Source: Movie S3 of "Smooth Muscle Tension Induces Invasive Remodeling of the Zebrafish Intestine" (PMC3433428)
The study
The authors work with zebrafish meltdown (mlt) mutants, which carry a mutation in myh11, the gene for smooth muscle myosin heavy chain. The mutation was already known to disrupt the architecture of the intestine. They image living larvae to study how the smooth muscle layer and the epithelium it surrounds affect each other.

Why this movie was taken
It is part of the basic description of the actin cytoskeleton in mutant epithelial cells. An anaesthetised mlt larva, embedded in agarose, expresses Lifeact-GFP (green, binds F-actin) in the intestinal epithelium, driven by a miR194 promoter. Smooth muscle is not labelled. Single view, sagittal confocal scans: the intestine appears as two facing layers of epithelial cells, with the lumen and apical cell surfaces in the middle and the basal surfaces on the outer sides. Filming starts at 72 h post-fertilization and lasts 5 h; 100 frames, so about 3 min apart (calculated). Scale not given.

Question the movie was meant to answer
Where is F-actin located in the mutant epithelial cells, and does its distribution change over time?

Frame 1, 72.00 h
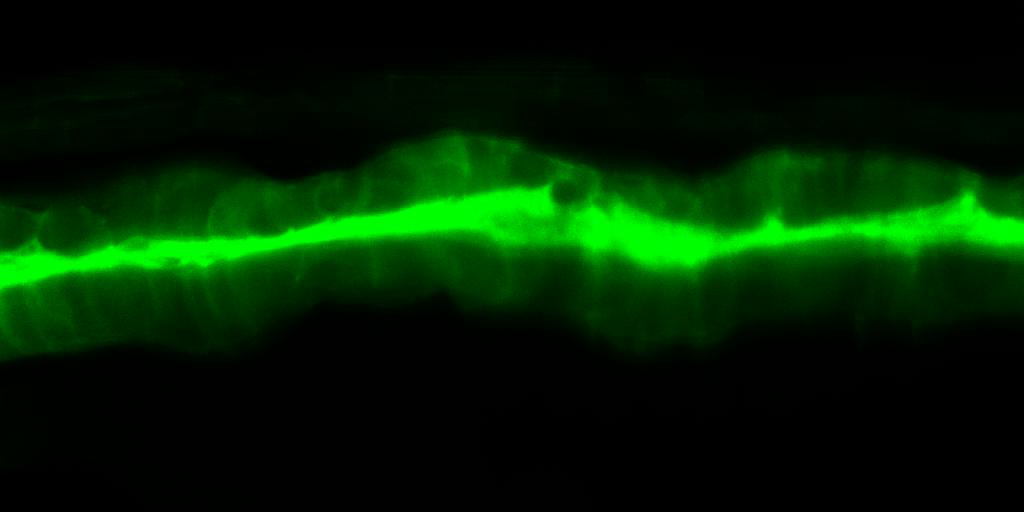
The larval gut is a tube of polarised epithelial cells, wrapped in smooth muscle that is unlabelled here. In healthy intestine, F-actin is concentrated apically, in microvilli, the terminal web and the junctional belt. Thinner cortical actin lines the lateral membranes, while the basal surface rests on basement membrane, facing the muscle. In *mlt* larvae the altered smooth muscle myosin changes the mechanical load on that basal side; earlier work links its slow tonic contraction to epithelial cells invading the surrounding tissue [PMC4892660]. The movie asks whether epithelial actin stays apical or is redeployed, for instance into basal protrusions.

At 72 h the epithelium is still a polarised, two-layered tube. Lifeact-GFP is strongest where the apical surfaces meet along a narrow, nearly closed lumen, and faint lines between cells mark lateral cortices. The basal margins are weakly labelled and gently scalloped, with no distinct actin-rich foci or protrusions. The scallops are probably settled folds: other *mlt* larvae filmed at this age, with labelled muscle, are reported not to contract yet. Short apical spikes reach between cells in places, probably small lumen folds or junctions. A rounded, dark profile touching the apical band could be a vacuole or a cell rounding up; a goblet cell is less likely, because differentiated cell types emerge only after about 74 h [PMC9385495]. The apical signal is saturated, so subtle changes there would be hidden.

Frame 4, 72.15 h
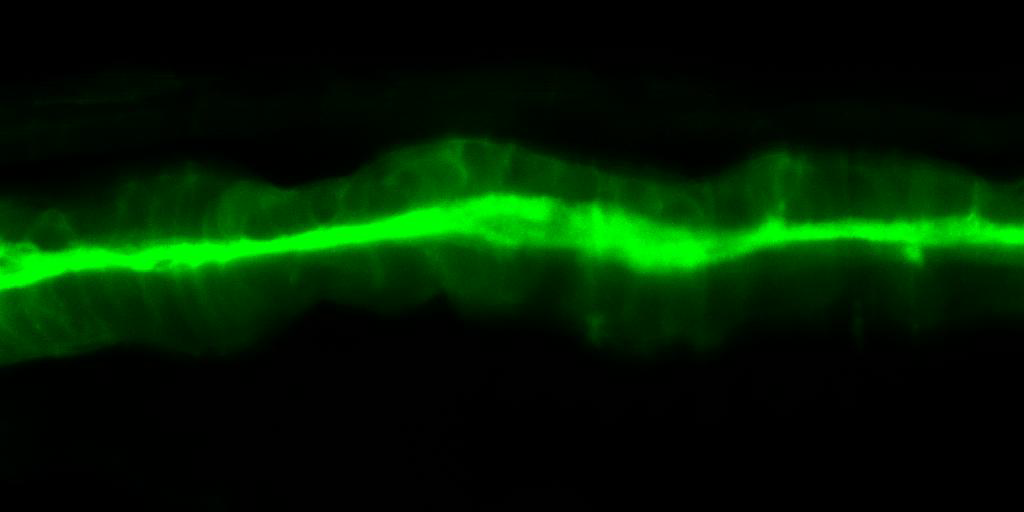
The epithelium keeps its apical-basal polarity over these nine minutes, with Lifeact-GFP still overwhelmingly concentrated along the apposed apical surfaces. The rounded profile beside the apical band is gone within the first three minutes, leaving columnar-looking epithelium above a persistent weak stretch in the band. That is too fast for a rounded cell to complete division, so it more likely moved out of the optical plane, though a collapsing vacuole remains possible. Nearby cell outlines also change together, which fits slight gut movement or focal drift.

One tall apical spike shortens while a small knot on the opposite apical surface sharpens, perhaps as the lumen folds shift or cells adjust their junctions. Faint spots also become clearer near the basal margin of one layer. They could be early basal actin accumulation, but they are weak and might be lateral cortices coming into focus; no protrusion crosses the basal boundary. The overall signal dips at 72.10 h and only partly returns by 72.15 h; faint tissue outside the gut dims too, so this is not actin loss.

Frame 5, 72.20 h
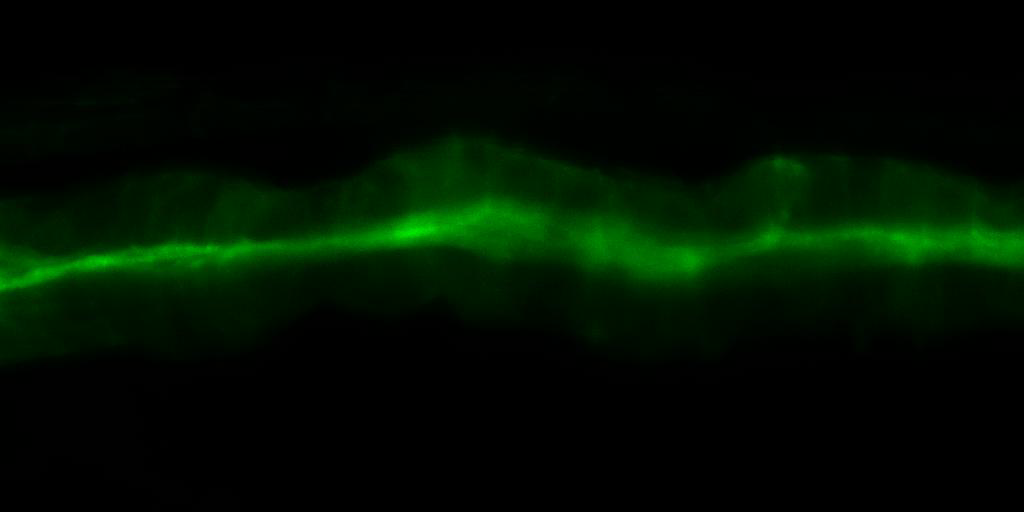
The epithelium stays polarised, and one cell, or a pair of neighbours, now stands out as a candidate site of basal actin enrichment. On the crest of a bulge in one layer, a short basal arc keeps its Lifeact-GFP signal while almost everything else dims, and a thin lateral line links it to an apical spike. A line was already there three minutes ago, so actin may be building up at the basal end of an existing cortex. A small tilt bringing that cell into focus could look the same. The arc follows the basal contour, and no protrusion extends beyond it.

The apical band dims along its whole length together with the cell bodies, which points to focus or detection rather than synchronous F-actin disassembly. With saturation relieved, the band is narrow in some stretches and broad and diffuse in the middle, where the apical surfaces are probably cut obliquely. The faint basal spots in the opposite layer have faded too, so they remain weak evidence for basal accumulation.

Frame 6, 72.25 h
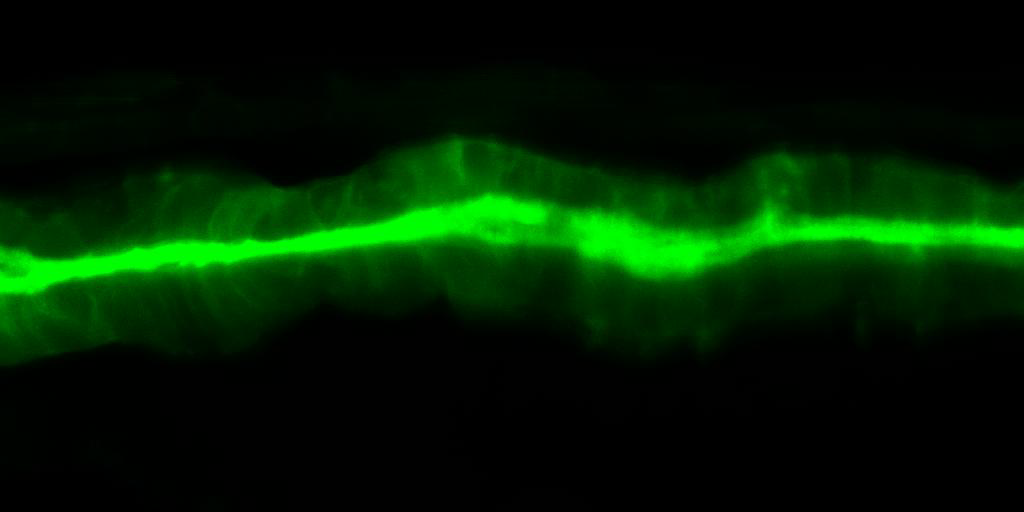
The epithelium keeps its apical F-actin belt, and the dimming three minutes ago was not a loss of filaments: apical band, lateral cortices and cell bodies all regain Lifeact-GFP together, as expected from recovered focus or detection. Lateral membranes reappear as fine lines in both layers, so the columnar cells still have cortical actin along their sides.

The candidate basal site has not grown. On the same bulge, the crisp arc has given way to patchy signal beneath the basal surface, above a broad apical spike. Actin there remains slightly enriched, but the arc's prominence probably owed much to the focal plane. Faint basal spots return in the opposite layer, so they are probably real structures, perhaps basal ends of lateral cortices or small actin foci. None clearly protrudes.

Near the persistent weak stretch, the apical band splits into two strands, possibly the facing apical surfaces around a slit of lumen, though saturation hides finer changes.

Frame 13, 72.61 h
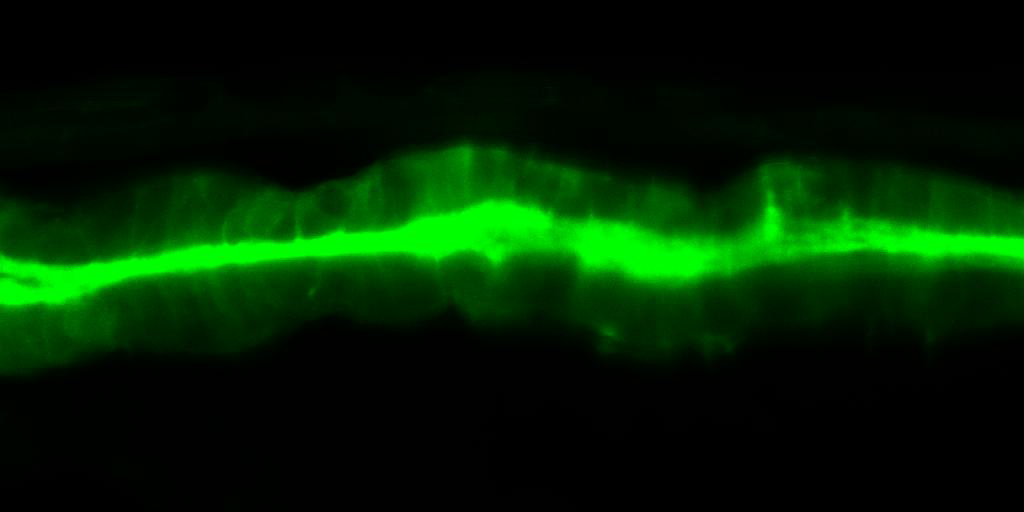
The epithelium still keeps most of its F-actin apical, but one cell boundary under the candidate bulge briefly fills with actin from apex to base. Its apical spike roughly doubles in height between 72.25 and 72.40 h, and at 72.45 h dense Lifeact-GFP spans the layer to a basal arc. By 72.51 h this splits into a spike and a separate basal patch, while a second bright column crosses the neighbouring epithelium and is gone by 72.61 h. Changes this large within three minutes could be a junction or fold tilting through the plane as easily as actin assembly; the tall spike remains, but the full-height column does not.

In the opposite layer, the earlier vague spots sharpen by 72.51 h into irregular, short basal streaks that persist through three frames, strengthening the case for local basal actin; none clearly extends into surrounding tissue. Apical surfaces near the middle of that layer change from nearly flat to two domes separated by actin-rich cusps.

Near one end, a cell against the apical band rounds up gradually from 72.25 h into a ring with thickened cortex by 72.56 h, then loses its outline at 72.61 h. Gradual rounding at the apical surface suggests entry into mitosis, likely in a gut still in its proliferative phase [PMC9385495], but no daughters can be recognised.

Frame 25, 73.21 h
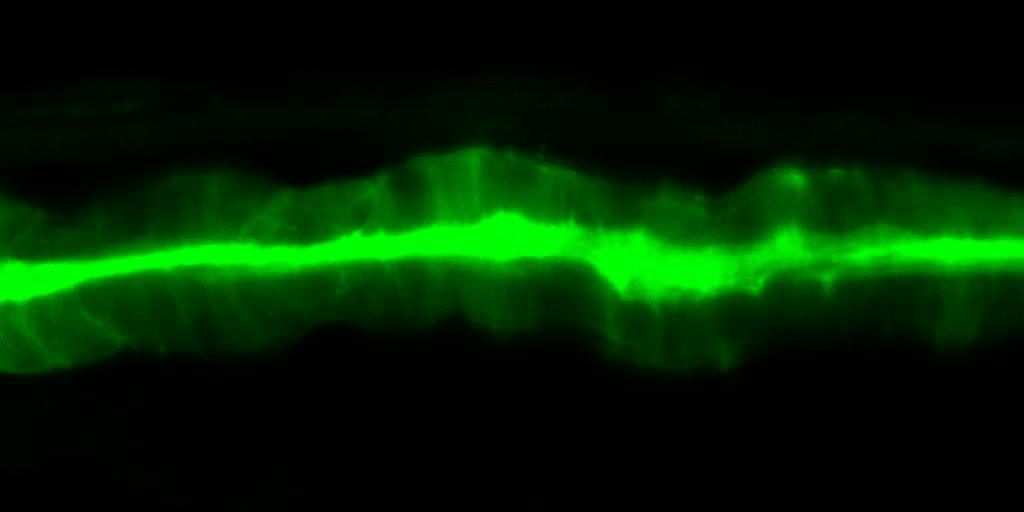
The epithelium keeps its dominant apical F-actin, but the candidate bulge again shows basal enrichment, this time more durable. Its tall apical spike drops to a broad mound within about six minutes, by 72.71 h, while a thin lateral line links it to the basal side. That line then fades, and from about 72.9 h Lifeact-GFP persists as a compact basal focus, joined by 73.21 h by smaller spots along the neighbouring basal margin. Local basal assembly, or retention of cortical actin there, is likely; a tilting cell boundary is the main alternative, and actin moving from apex to base is not shown. No protrusion clearly leaves the layer.

Opposite this bulge, the smooth apical surface becomes scalloped with actin-rich cusps after 73.1 h, while the earlier central domes flatten. Such doming is therefore reversible, probably reflecting shifting load or focus. The opposite layer's basal streaks have changed shape and partly faded, though a focus remains at one corner, so these deposits look dynamic rather than steadily growing.

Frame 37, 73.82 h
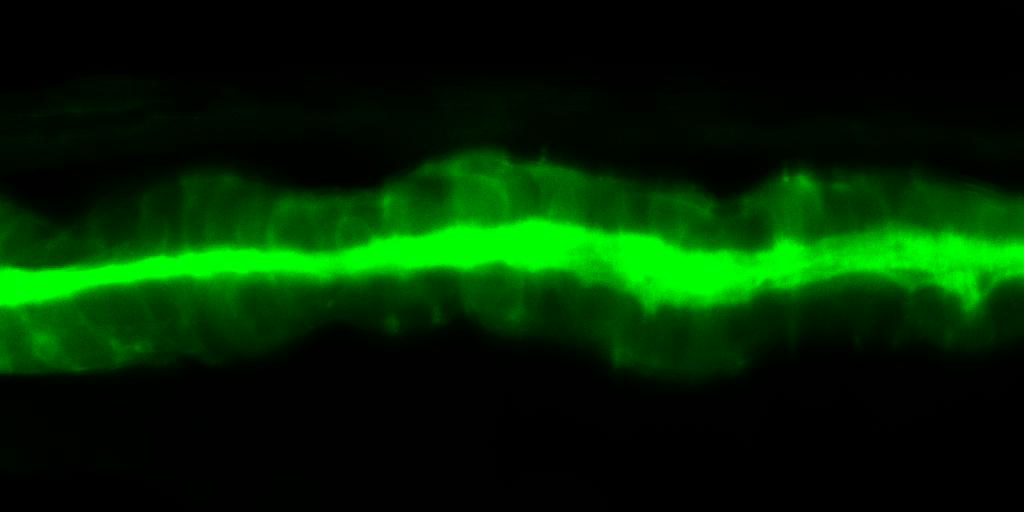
The epithelium now carries basal actin foci at several sites, while most F-actin stays apical. Beside the central bulge, a diffuse Lifeact-GFP patch near the basal end of a cell boundary condenses into a compact focus by 73.72 h. In the opposite layer, a short streak appears near the basal notch around 73.52 h and persists, a second spot shows at 73.82 h only, and a diffuse patch lies across the notch. Local actin assembly or cortical clustering is likely, though cells shifting through focus could contribute. The candidate bulge's focus loosens into small margin puncta, so these deposits remodel. A tiny spike at the basal margin of the central bulge is too small to call a protrusion.

Near one end of that opposite layer, a columnar cell rounds up by 73.57 h, shrinks to a small actin-rimmed profile at 73.62 h, and is replaced from 73.67 h by a deep actin-rich apical cusp. A cleavage furrow entering from the apical side would look like this, but so would a cell leaving the plane beside a fold; two daughters are not resolved. Lateral borders in the central bulge go from straight to curved, suggesting that cells are being bent, perhaps by uneven load, or tilted in the optical plane.

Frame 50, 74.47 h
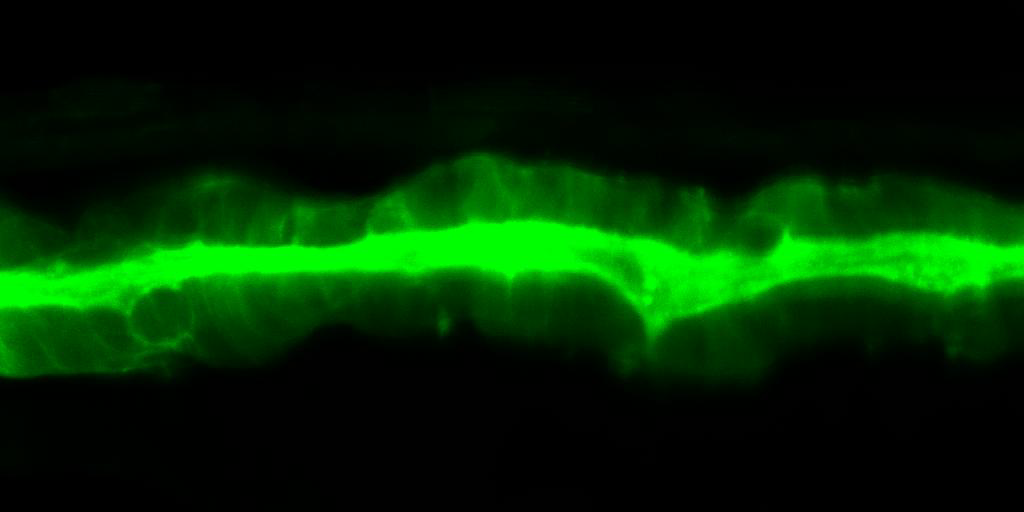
The epithelium's most marked change is apical folding: in the layer opposite the candidate bulge, a ragged apical margin becomes a smooth dome ending in a deep, actin-rich cusp. The cusp begins to sharpen around 74.1 h and deepens fastest after 74.27 h, while a dimmer pocket opens in the apical band, bounded by a thin actin line. The pocket is probably a slit of lumen between apical surfaces previously cut obliquely; tissue bending or tilt explains this better than actin loss. The older cusp near one end broadens and flattens.

Near the other end of the same layer, a cell rounds up against the apical band: a slanting columnar outline at 74.27 h becomes pear-shaped by 74.37 h and a crisp cortical ring by 74.47 h, with an actin-rich strand along its basal side. This gradual rounding at the apical surface most likely marks entry into mitosis; a vacuole or a change of plane is less likely, and no division is visible yet.

The basal focus by the notch persists throughout, whereas the brief spot beside it is gone by 73.87 h and the patch across the notch fades by about 74.1 h. Basal deposits thus differ in lifetime, and none clearly invades.

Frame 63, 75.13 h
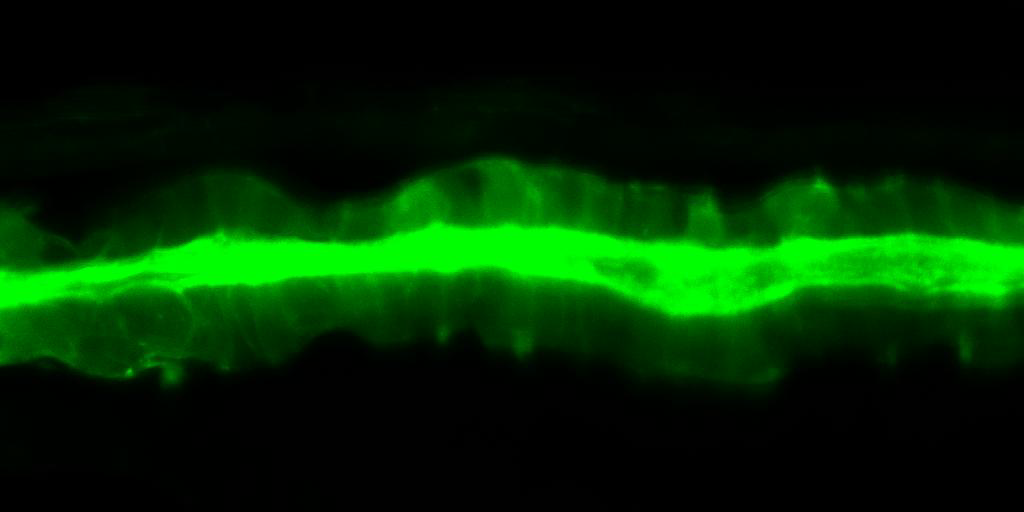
The epithelium now produces its most convincing basal actin structure so far. Beneath the site of the former ring, Lifeact-GFP is mostly a smooth basal line until about 74.83 h. A compact punctum brightens on it by 74.88 h, and a small knob projects past the margin from 74.93 h, persisting and brightening through 75.13 h with an actin streak beside it. This fits local basal actin assembly, possibly an early protrusion, although a bulging cell edge tilting into focus could look similar; invasion is not shown.

The ring stays round until 74.53 h, narrows at 74.58 h, and leaves a rounded cell about half as wide at 74.63 h, with an actin-rich apical cusp beside it. That smaller cell keeps a thick basal cortex until about 74.83 h. This is what one daughter of a division would look like, but the second is not resolved among the shifting neighbours, so narrowing by a plane shift remains possible.

Farther along, the deep apical cusp relaxes into a broad, rounded trough by 74.93 h, another reversible fold, while the pocket persists. The notch's basal focus endures and the patch across the notch returns, so basal enrichment is now multifocal.

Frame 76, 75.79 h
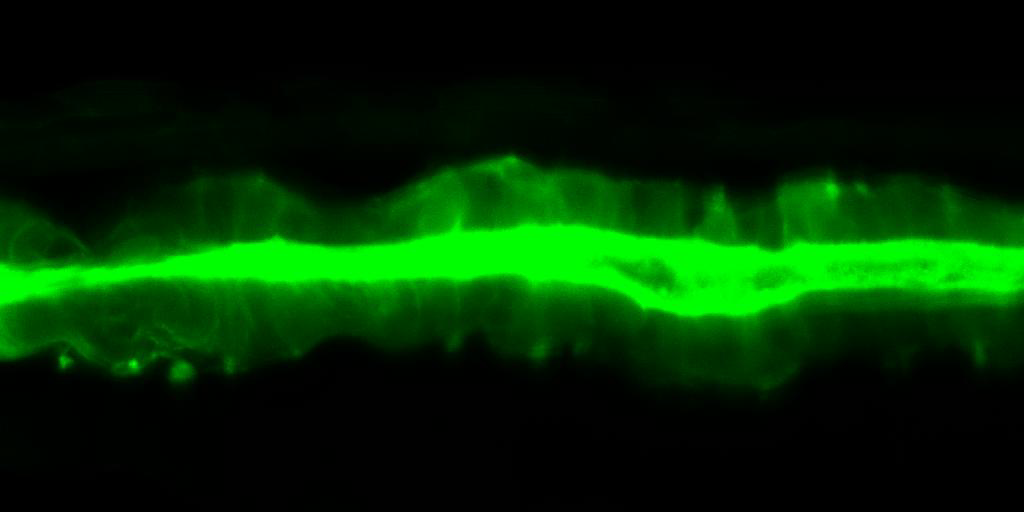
The epithelium now holds a persistent row of basal actin structures, and the knob beneath the former ring has grown into a rounded, Lifeact-GFP-filled bulb. It enlarges mostly between 75.43 and 75.64 h, is largest around 75.64 to 75.69 h, then shrinks slightly. Beside it, a compact focus brightens and stays small, while another appears further along the same basal margin by 75.59 h and lasts. Persistence for over half an hour makes a true basal protrusion likelier than flicker. From 75.18 to about 75.43 h an actin-labelled bridge joins the bulb to the basal margin, so it probably starts as part of a cell; later a dark gap separates them in this plane. In the related *mlt*/S237Y larvae, actin-rich protrusions cross gaps in the basement membrane and are called invadopodia [PMC4892660], but this smooth, round bulb could equally be a bleb, and matrix breach cannot be seen.

Across the lumen, a basal focus also sharpens at the crest of the central bulge by 75.69 h.

A rounded profile returns, abutting the apical band as a ring at 75.33 h, then dwindles and vanishes by 75.59 h without visible daughters, giving way to upright cell borders. A rounded cell or vacuole leaving the plane fits better than division. The slit of lumen above it opens at 75.23 h and closes within minutes.

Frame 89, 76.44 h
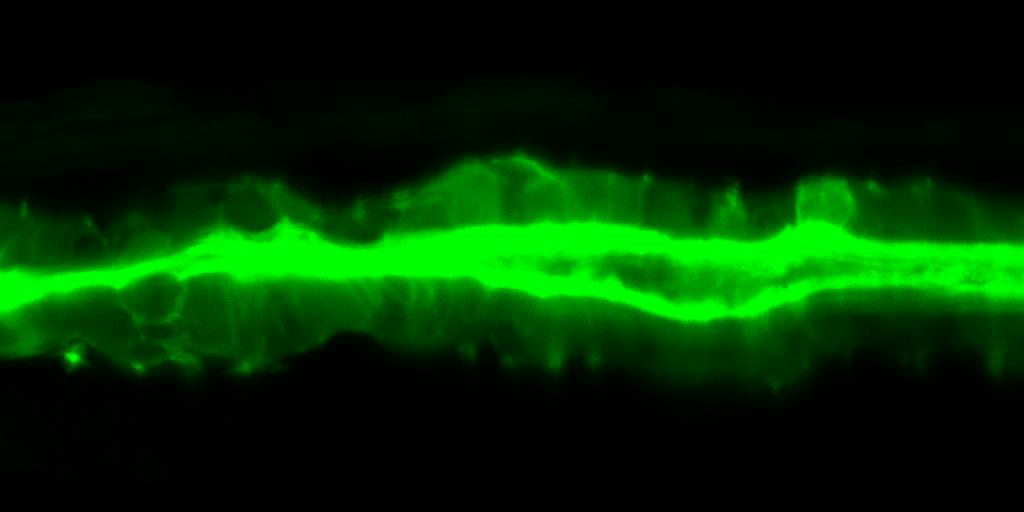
The epithelium loses its largest basal actin structure while neighbouring foci remain. The Lifeact-GFP-filled bulb dims from 75.89 h and shrinks through 76.14 h, while an actin arch along the basal margin connects it with the compact focus; by 76.24 to 76.29 h it is only the end of that arch. Such a continuous link fits a bleb or short-lived protrusion being drawn back better than progressive invasion or a detached fragment. The focus nearest that end of the gut brightens. Across the lumen, the central bulge's focus spreads into a short basal arc by 76.44 h.

At the candidate bulge, the cell with a bright basal focus gives way at 75.94 h to a rounded, brightly outlined profile with two compartments side by side, separated by an actin line that is visible in many later frames. It lasts through 76.44 h while apical actin mounds up beneath it. Two adjoining cells, or one folded cell cut crosswise, explain this better than one cell held in mitosis.

The facing apical belts also separate along a longer slit, probably lumen opening or entering the plane. Beneath the apical band near one end, another cell is rounding: its outline draws together at 76.39 h and becomes a cup with thick actin sides by 76.44 h, as in early mitosis. Across the lumen from it, a darker cell has also become rounded since 76.29 h.

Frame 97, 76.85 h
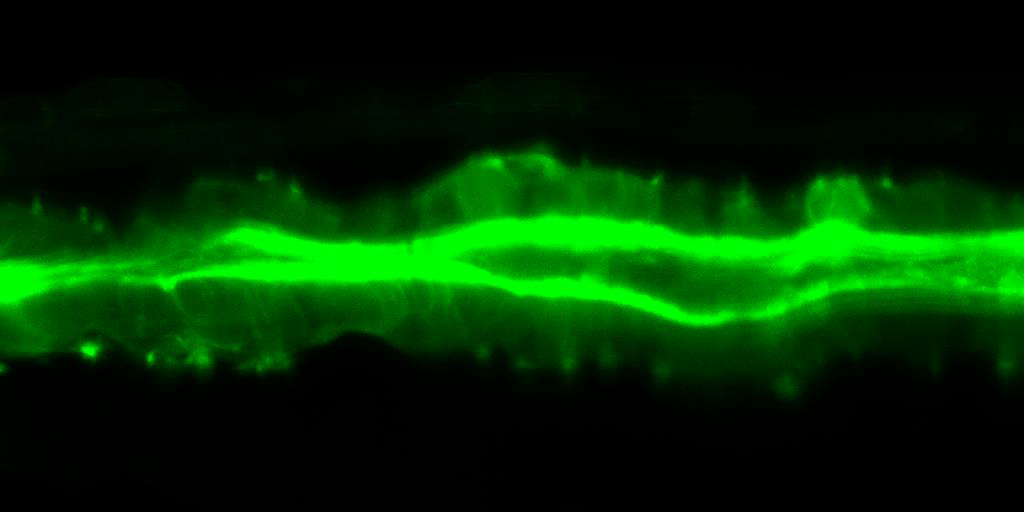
The epithelium now divides in view. Near one end, the rounded cell under the apical band keeps a thick cortical ring until 76.60 h. At 76.65 h two smaller outlines fill the same space, with a bright knot of actin between them, and by 76.70 h an actin-rich apical cusp has cut in between the pair. By 76.80 h the cusp continues basally as a single border between two broader cells. This sequence is best read as cytokinesis: a cleavage furrow closing, then the daughters spreading and sharing a new junction. Across the lumen, a darker rounded cell is sharp at 76.55 h, shrinks against the apical band at 76.60 h and is gone by 76.65 h; two bright basal foci appear just beyond it, one as a knob outside the margin.

The facing apical belts separate into two F-actin bands around a clearer lumen, mainly between 76.70 and 76.80 h. Fluid or a changed muscle load may be opening it, but a shift toward mid-lumen would also clear the obliquely cut apical surface.

Basal actin becomes more widespread: beneath the dividing cell, streaks resolve into bright puncta by 76.70 h, and the central bulge's arc breaks into separate foci. Farther along that layer, a basal spot becomes a soft bulb, possibly a bleb or early protrusion; invasion is not shown. The two-compartment profile persists above its apical mound.

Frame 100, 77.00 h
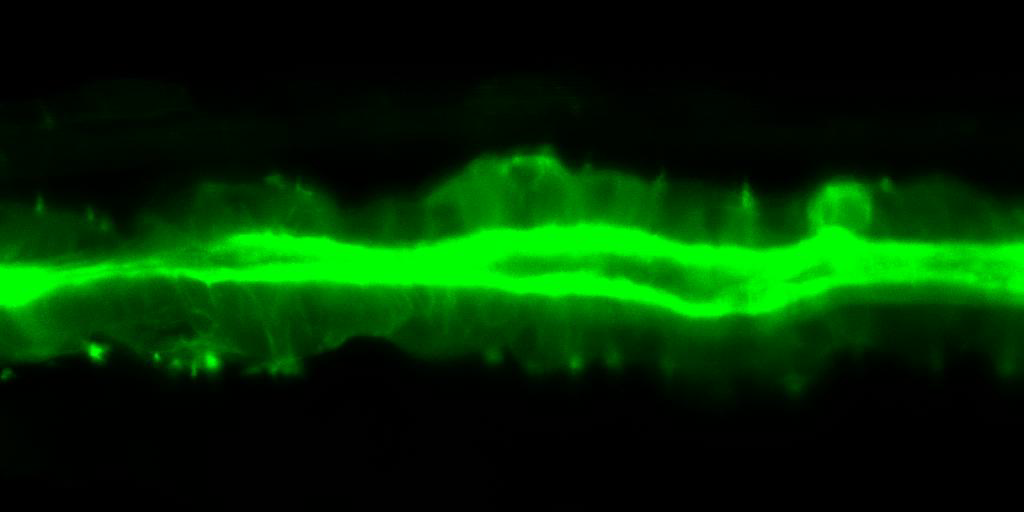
The epithelium's opened lumen partly closes again. Both apical F-actin belts hold their separation until 76.90 h, then broaden and converge by 76.95 h, most strongly beside the two-compartment profile, where hazy actin fills the gap. The cusp between the newly divided cells flattens too, though a thin border still runs basally between them at 76.95 h. Muscle squeezing could narrow the lumen, but the simultaneous thickening of both belts fits a plane returning to obliquely cut apical surface better than new actin assembly.

The two-compartment profile brightens around its rim but still shows its internal partition about an hour after it appeared, which supports adjoining or folded cells rather than a single cell in mitosis.

Basal foci outlast the apical change: the bright puncta opposite the central bulge persist, the bulge's foci rejoin into an arc, and a streak near the division site sharpens basally. The soft bulb dims, again suggesting turnover or drift. Over five hours, actin thus remains mainly apical but gains many dynamic basal foci, without demonstrated invasion.

